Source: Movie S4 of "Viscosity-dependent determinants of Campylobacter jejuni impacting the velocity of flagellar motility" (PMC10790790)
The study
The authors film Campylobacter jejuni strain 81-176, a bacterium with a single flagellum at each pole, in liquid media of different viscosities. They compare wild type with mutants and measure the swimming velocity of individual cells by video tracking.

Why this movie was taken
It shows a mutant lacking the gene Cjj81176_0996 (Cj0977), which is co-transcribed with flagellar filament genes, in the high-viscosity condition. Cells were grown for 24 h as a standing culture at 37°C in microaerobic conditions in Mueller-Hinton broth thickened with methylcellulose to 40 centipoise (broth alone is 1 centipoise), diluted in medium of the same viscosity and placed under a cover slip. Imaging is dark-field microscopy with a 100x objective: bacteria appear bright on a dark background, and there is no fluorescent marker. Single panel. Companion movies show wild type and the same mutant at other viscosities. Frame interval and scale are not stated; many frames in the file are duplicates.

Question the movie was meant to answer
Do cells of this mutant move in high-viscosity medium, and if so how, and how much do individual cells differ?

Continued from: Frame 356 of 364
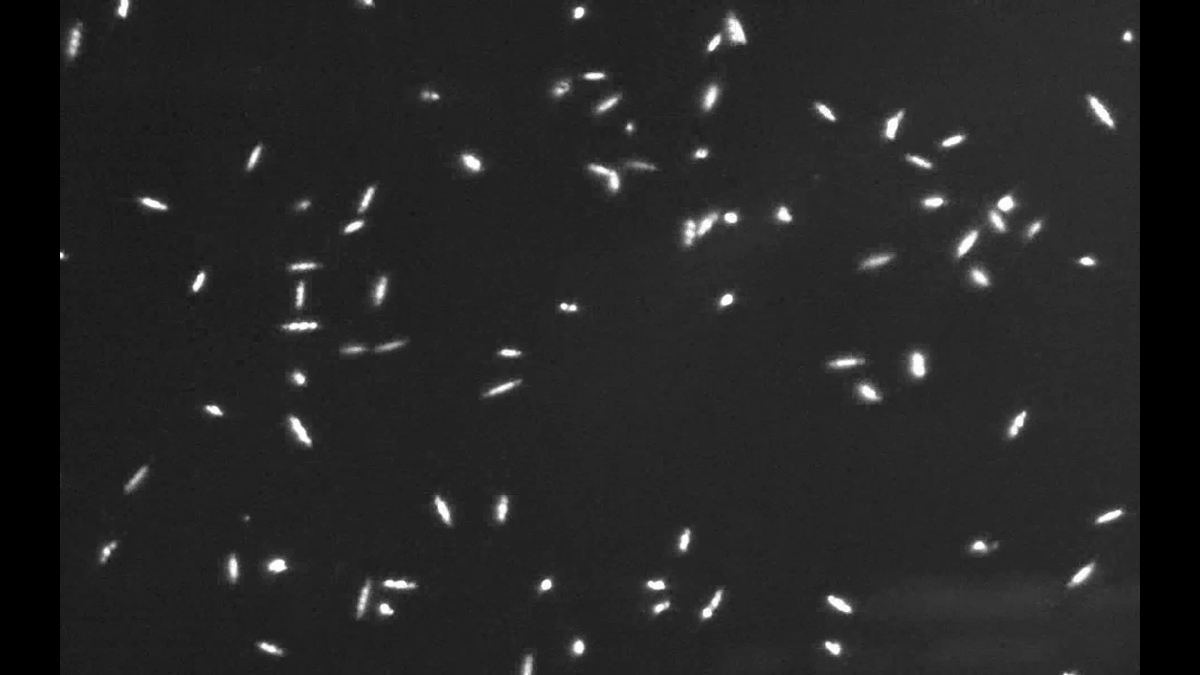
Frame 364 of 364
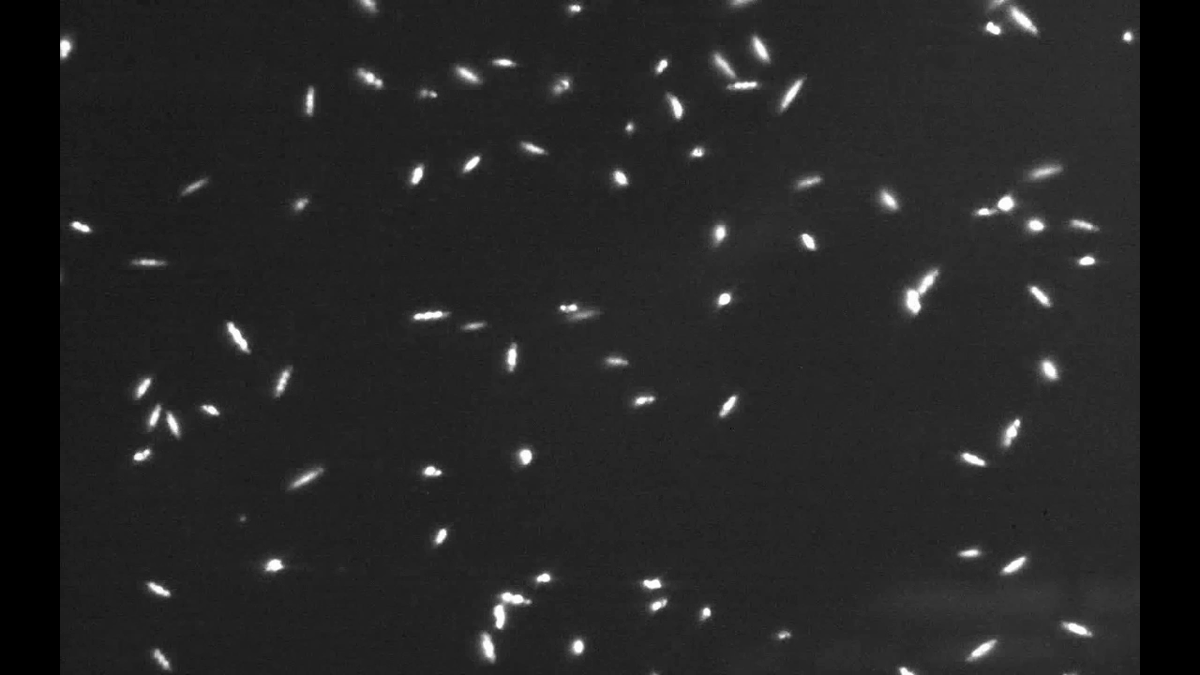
Swimming in the Cj0977-lacking population persists to the end of the movie, and the last tracks show stable thrust along the body axis. Three elongated cells move rightward on nearly parallel paths, while another crosses the central field leftward, covering about six body lengths. Opposing courses at the same moment exclude bulk flow and point to flagellar rotation in each cell.

Pace is uneven even among straight swimmers. The leading one of the three outruns its companions by about half, although one of these has the clearest beaded body, so visible helicity alone does not predict speed. A thick cell advances only about two body lengths toward the top of the field, without stalling. Motor output, filament state, cell size or drag near the glass could each contribute.

The leading swimmer passes beside the two-lobed cell without displacing it, supporting attachment, while several compact cells barely creep. The mutant is therefore motile at 40 centipoise but heterogeneous; whether it is slower than wild type needs the companion movies.

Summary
*C. jejuni* swims when ion-driven motors turn a flagellum at each pole. In wild type, one filament can wrap the body while the other pushes, and wrapping reverses ends when the cell changes direction (PMC7332011). Here, cells lacking Cj0977 swim at 40 centipoise from frame 1 to 364 without evident loss of activity (real times unknown). A typical swimmer covers about 0.6 body lengths per frame on a smooth path along its long axis, with all headings present at once. Several cells reverse without turning round; one beaded cell shuttles to and fro from about frame 94 to 206.

About a quarter of the cells do not swim. More than a dozen compact or ring-like cells, and a faint particle, drift together the same way, the best-followed by about five to six body lengths of an elongated cell over the whole movie, so slow flow probably carries them. A bright round cell near the right edge, a compact cell at the bottom and the two-lobed cell keep their places from the start, so they are probably attached. Between these groups, a few cells move weakly, stop or restart.

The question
Yes, most cells of this mutant move at 40 centipoise, and the movie answers this clearly. Mixed headings and opposing straight courses exclude bulk flow and indicate propulsion by each cell, presumably flagellar. How they swim is answered partly: long, gently curved runs along the body axis, interrupted by reversals in which the other end leads. Filaments, wrapping and motor direction are invisible. Cells differ strongly: among those classed as swimmers, the slowest tenth go less than half as fast as the median and the fastest tenth over one and a half times as fast.

The companion wild-type movie at 40 centipoise, tracked the same way, has fewer non-swimmers (about a tenth) and a higher median pace (about 0.73 body lengths per frame). The fastest tenth of cells are similar, and the difference lies mostly in a slow tail that wild type lacks. This suggests that loss of Cj0977 makes more cells weak or immobile rather than slowing all of them. It rests on one movie each and assumes equal frame interval and scale, so absolute speeds and the size of the effect remain open.

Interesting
1. Single cells reverse, and one does so asymmetrically. The beaded shuttling cell turns at about frames 113, 118, 131, 136, 149 and 158, and again up to 202; from 113 to 158 it retreats about twice as fast as it advances. Isolated swimmers also reverse at about 91, 259, 281 and 287. Confidence is high for the reversals and low for the cause. Unequal thrust from the two poles, or wrapped against unwrapped swimming, could explain the asymmetry. A wild-type cell also reverses in its companion movie, so this is not peculiar to the mutant. High-speed imaging of labelled filaments would test it.

2. Non-swimmers are mostly compact or ring-like, but some of this is orientation. One ring-like cell slowly becomes an oval, a crescent and an oval again while drifting, as a rolling curved body would. Confidence is moderate to high that they are unpropelled and low on cause. Viability and flagellar staining, at several culture ages and in wild type, would separate ageing from lost filaments.

3. The two-lobed cell keeps its place but spends dozens of frames at a time with one or two lobes, changing far more slowly than swimmers move. Slow rolling or pivoting on an attachment is likely, and motor-driven rotation is not needed. Similarly, a cell at rest until about frame 127 swam off after another crossed it, so attachment or stalling may be reversible. Faster imaging with and without a motor inhibitor, or in a paralysed mutant, would show what is powered.

